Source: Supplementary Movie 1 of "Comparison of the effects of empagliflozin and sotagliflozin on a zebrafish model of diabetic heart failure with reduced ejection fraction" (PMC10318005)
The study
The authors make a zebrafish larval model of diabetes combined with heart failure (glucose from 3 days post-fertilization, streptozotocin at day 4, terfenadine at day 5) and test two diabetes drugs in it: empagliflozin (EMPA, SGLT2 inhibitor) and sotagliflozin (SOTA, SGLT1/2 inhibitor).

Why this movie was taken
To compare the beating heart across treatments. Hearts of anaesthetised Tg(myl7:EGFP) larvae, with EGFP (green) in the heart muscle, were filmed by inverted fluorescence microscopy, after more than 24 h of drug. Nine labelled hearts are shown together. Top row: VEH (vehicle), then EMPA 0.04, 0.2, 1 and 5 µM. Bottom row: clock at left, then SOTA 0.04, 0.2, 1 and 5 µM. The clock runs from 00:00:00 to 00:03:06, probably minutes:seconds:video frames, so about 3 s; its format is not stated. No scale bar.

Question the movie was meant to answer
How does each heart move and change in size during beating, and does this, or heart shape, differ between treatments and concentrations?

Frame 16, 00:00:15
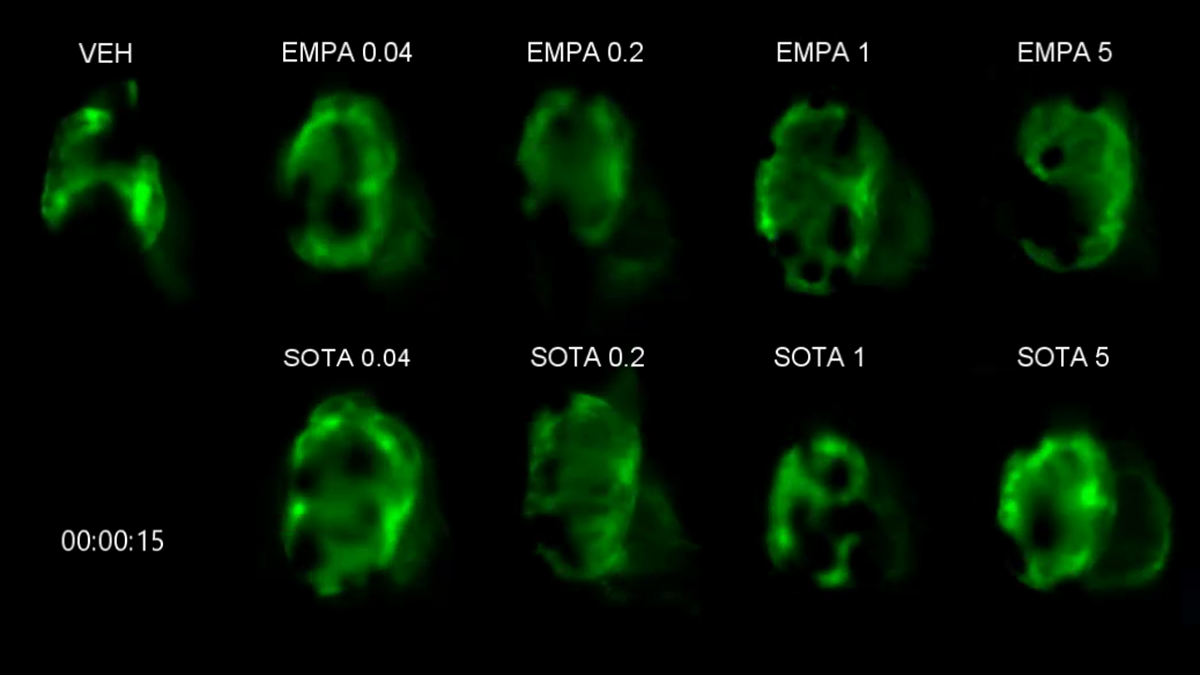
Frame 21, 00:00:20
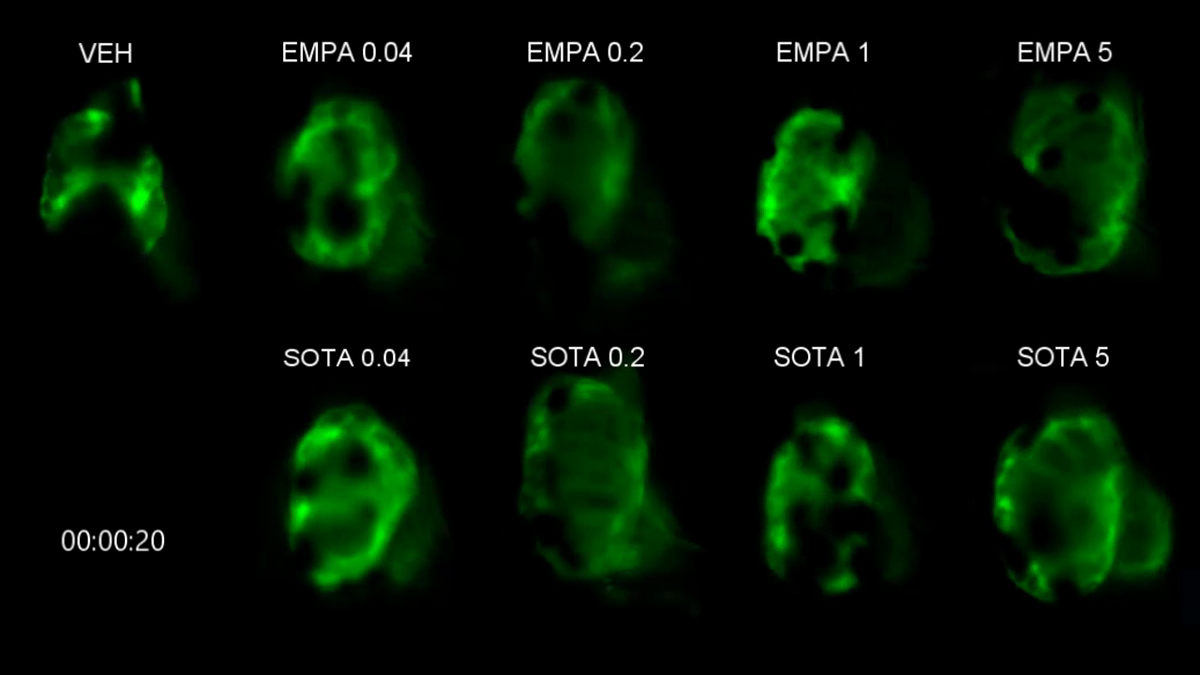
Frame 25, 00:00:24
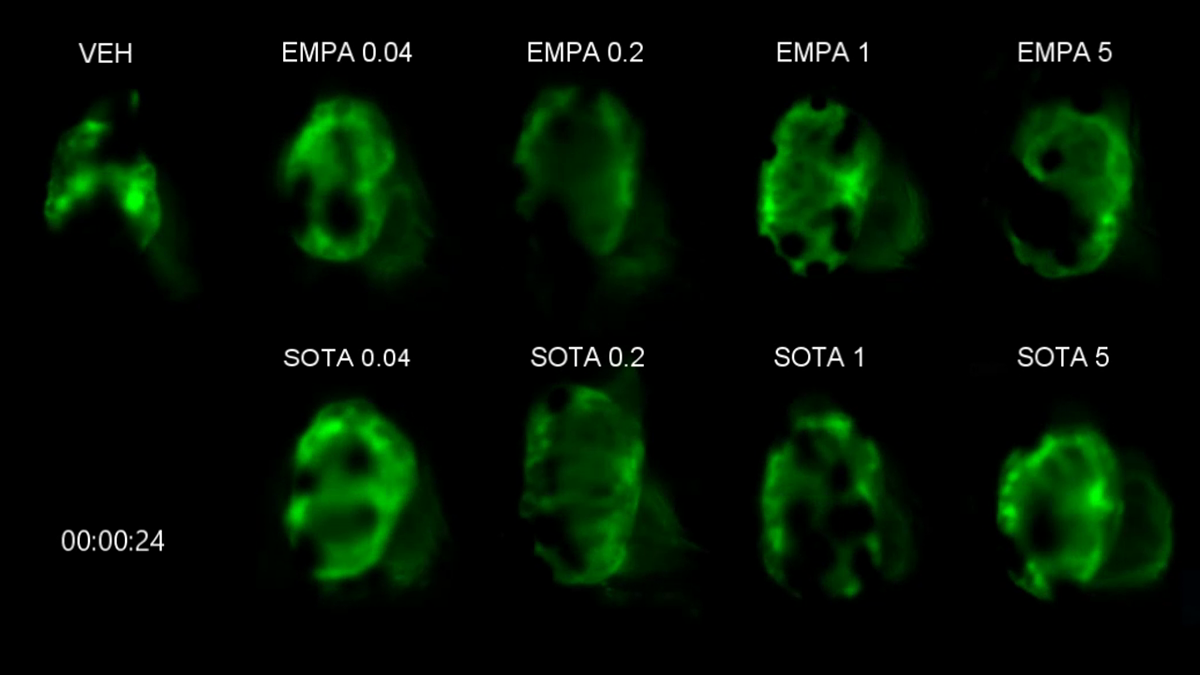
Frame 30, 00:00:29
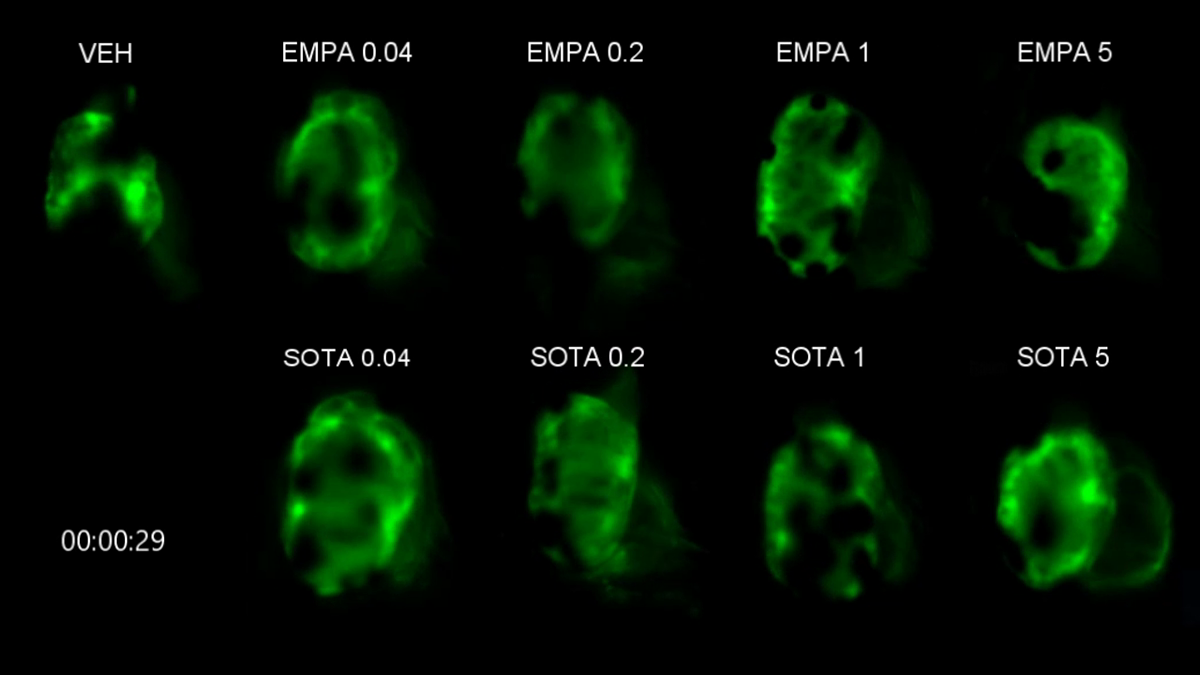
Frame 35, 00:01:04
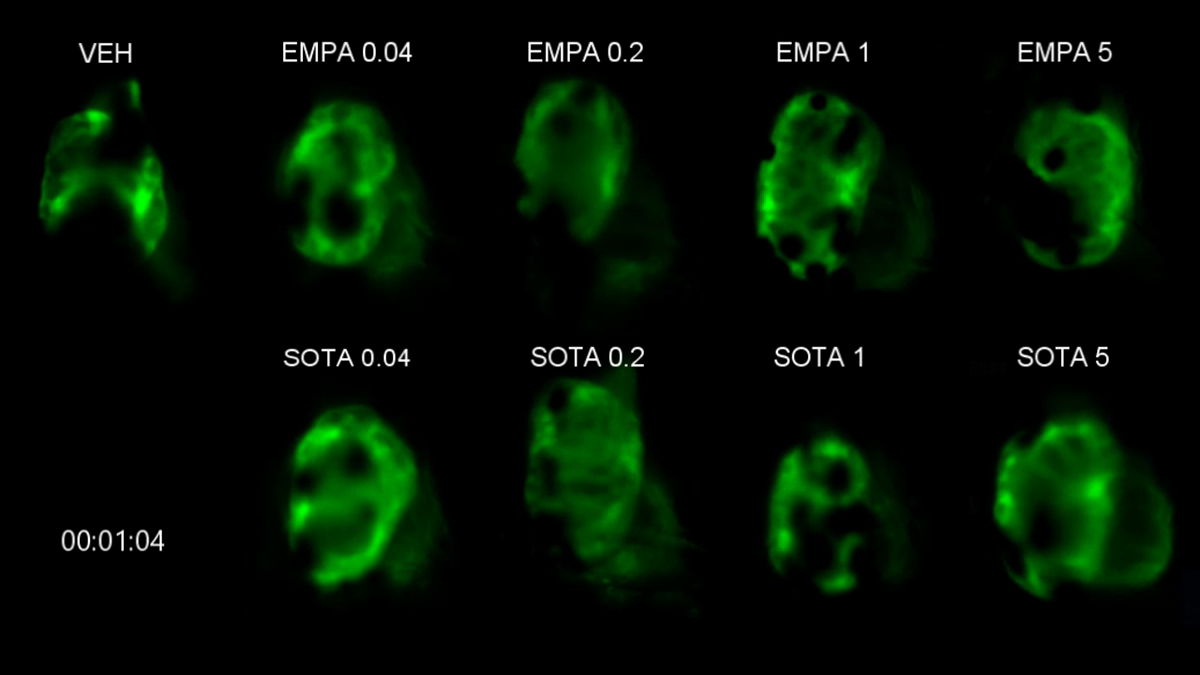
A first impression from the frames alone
EMPA 1 atrium beats twice for each ventricular ejection. Seen: the atrium brightens and draws in at about frames 25, 36, 52, 63, 79 and 90. The ventricle starts a new systole only at about 13, 40, 67 and 94. Each atrial beat at 25, 52 and 79 falls on a ventricle still notched at its lower end and is followed by no new shortening. The beats at 36, 63 and 90 are followed by systole. Known: terfenadine can cause 2:1 atrioventricular block in zebrafish larvae. Inference: this heart is in 2:1 conduction, so its slow ventricular rhythm and large stroke need not reflect better contractility from the drug. The background does not mention a conduction defect. The beat at 79 is weak, and images renew only about every four frames.

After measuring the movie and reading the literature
Treated fish heart may skip alternate ventricular beats
In one drug-treated "heart failure" fish larva the upper heart chamber moves twice for each beat of the main pumping chamber, probably because every second beat is blocked (a known effect of the drug used to make the fish ill), and the movie and the paper's figure disagree on which treatment this fish had.

No electrical or full-rate recording exists, so what follows about conduction is inference.

In the heart labelled EMPA 1 the atrium brightens seven times (9, 25, 36, 52, 63, 79, 90) against four ventricular maxima (9, 36, 63, 90). At 3 of 3 extra events (25, 52, 79) the lower atrial edge draws up by 15, 13 and 7 pixels and is back by the next image, while the ventricle keeps slowly filling and does not shorten. The first reader's observation is right.

I favour 2:1 atrioventricular conduction, about 70%. The movie renews images only every 3-4 frames, but undersampling a one-to-one heart cannot by itself produce two atrial events per beat. Measuring the atrium in all nine hearts gives two events per cycle in 3 (EMPA 1, SOTA 1 and a very dim EMPA 5), one in 5, and one unclear. The three have the slowest ventricles, and half their period is close to the beat period of the others.

Several measurements go against it. The events alternate at about 12 and 15 frames, not clearly equal. The atrial edge retracts at the extra events but not at three of four conducted ones. Each extra event falls in early ventricular relaxation. All this would suit a rival, one-to-one beating with passive early emptying followed by the real atrial beat (about 25%); slow hearts would show the two phases apart, fast hearts merged. Voltage or calcium imaging would decide.

The cause is untested. Terfenadine is likely: PMC8533351 found 2:1 block in 94% of terfenadine larvae, with the ventricle contracted through the missed beat and larger stroke volume; PMC6243390 also saw block. But the vehicle heart, which had terfenadine too, shows one event per cycle. What is left as new is a probable instance in a treated larva, one fish per group. Whether it inflates shortening is not shown.

The paper measures ventricular shortening and beat-interval variation; atrial rate and block were not found in the parts read. Its EMPA 1 flow trace beats at about 1.8 Hz against roughly 1.1 Hz here, so the published example is not in this rhythm.

Separately, by eye the movie's EMPA 1 heart is the heart shown as SOTA 1 in Fig. 4a, and the movie's SOTA 1 heart is shown there as EMPA 1, with the same holes and outlines. The published correction covers only Fig. 3d. Until this is resolved, this rhythm cannot be assigned to empagliflozin.

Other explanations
1. One-to-one beating with two-phase filling: early passive emptying, then the true atrial beat. About 25%. For: each extra event coincides with early relaxation (ventricle +11 to +13%); unequal 12/15-frame spacing; slow hearts would separate the two phases and fast hearts merge them, which fits the 3 slow versus 5 faster hearts equally well; edge movement differs between event kinds. Against: recoil of the edge within one image while the ventricle still fills; wall brightening similar to conducted events; period halving to a shared rate. Not excluded; needs voltage or calcium imaging.
2. Brightening from focus or ventricular movement, about 4%. Against: ventricle is small at the extra events, and the atrial edge itself moves. For: fixed ROIs and ventricular spill at the conducted events, so conducted peak heights are not pure atrial signal; same caution for SOTA 1 and EMPA 5.
3. Sampling or looping artefact, about 1%. Five hearts sampled similarly show one event per cycle.
4. Given 2:1, a cause other than terfenadine (anaesthetic, diabetes treatment, SGLT inhibitor, fish-to-fish variation): about 35%. No terfenadine-free heart is in the movie.

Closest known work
PMC8533351 (opened), nearest: terfenadine 24 h in 3 dpf larvae, 2:1 block in 94%, ventricle contracted in the missed beat, stroke volume 1.31-fold, output 0.52-fold. Same drug and pattern; differs in age, dose, no diabetes, no SGLT inhibitor, and it had larger numbers.
PMC6243390 (opened): terfenadine in fluorescent-heart larvae, rate 180 to 80-100 per min, some AV block; a herbal treatment stabilised rhythm.
PMC9455557 (abstract only): empagliflozin and ion channels in adult zebrafish heart.
PMC10318005 (source, opened).
Left as new: only a likely instance of the same block in an SGLT-inhibitor-treated larva shown as an improved heart. No paper found on AV ratio in such larvae.

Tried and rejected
First ventricle segmentation failed, an earlier script crashed; replaced by hull, edges and fixed wall ROI. Atrial cavity ROI and thresholded atrial area rejected (ventricle overlap, brightness threshold). Thresholded V area of a check not used for timing. My earlier claim that the two events lie half a cycle apart depended on choosing a period of 26.2; over 25.85-27.9 the separation is 0.38-0.43 in the model, so the claim is withdrawn for EMPA 1 (SOTA 1 about 0.54, EMPA 5 about 0.56). Image folding alone does not separate 13.3 from about 27 frames in this heart (208 vs 195). EMPA 5 fit is poor (leave-one-out 0.75-0.84). SOTA 1 ROI also takes in ventricle at its largest, and has irregular peaks at 25-29. SOTA 0.2 shows two small peaks at about 5 grey levels, not scored; I had called it probably one-to-one, which is withdrawn.

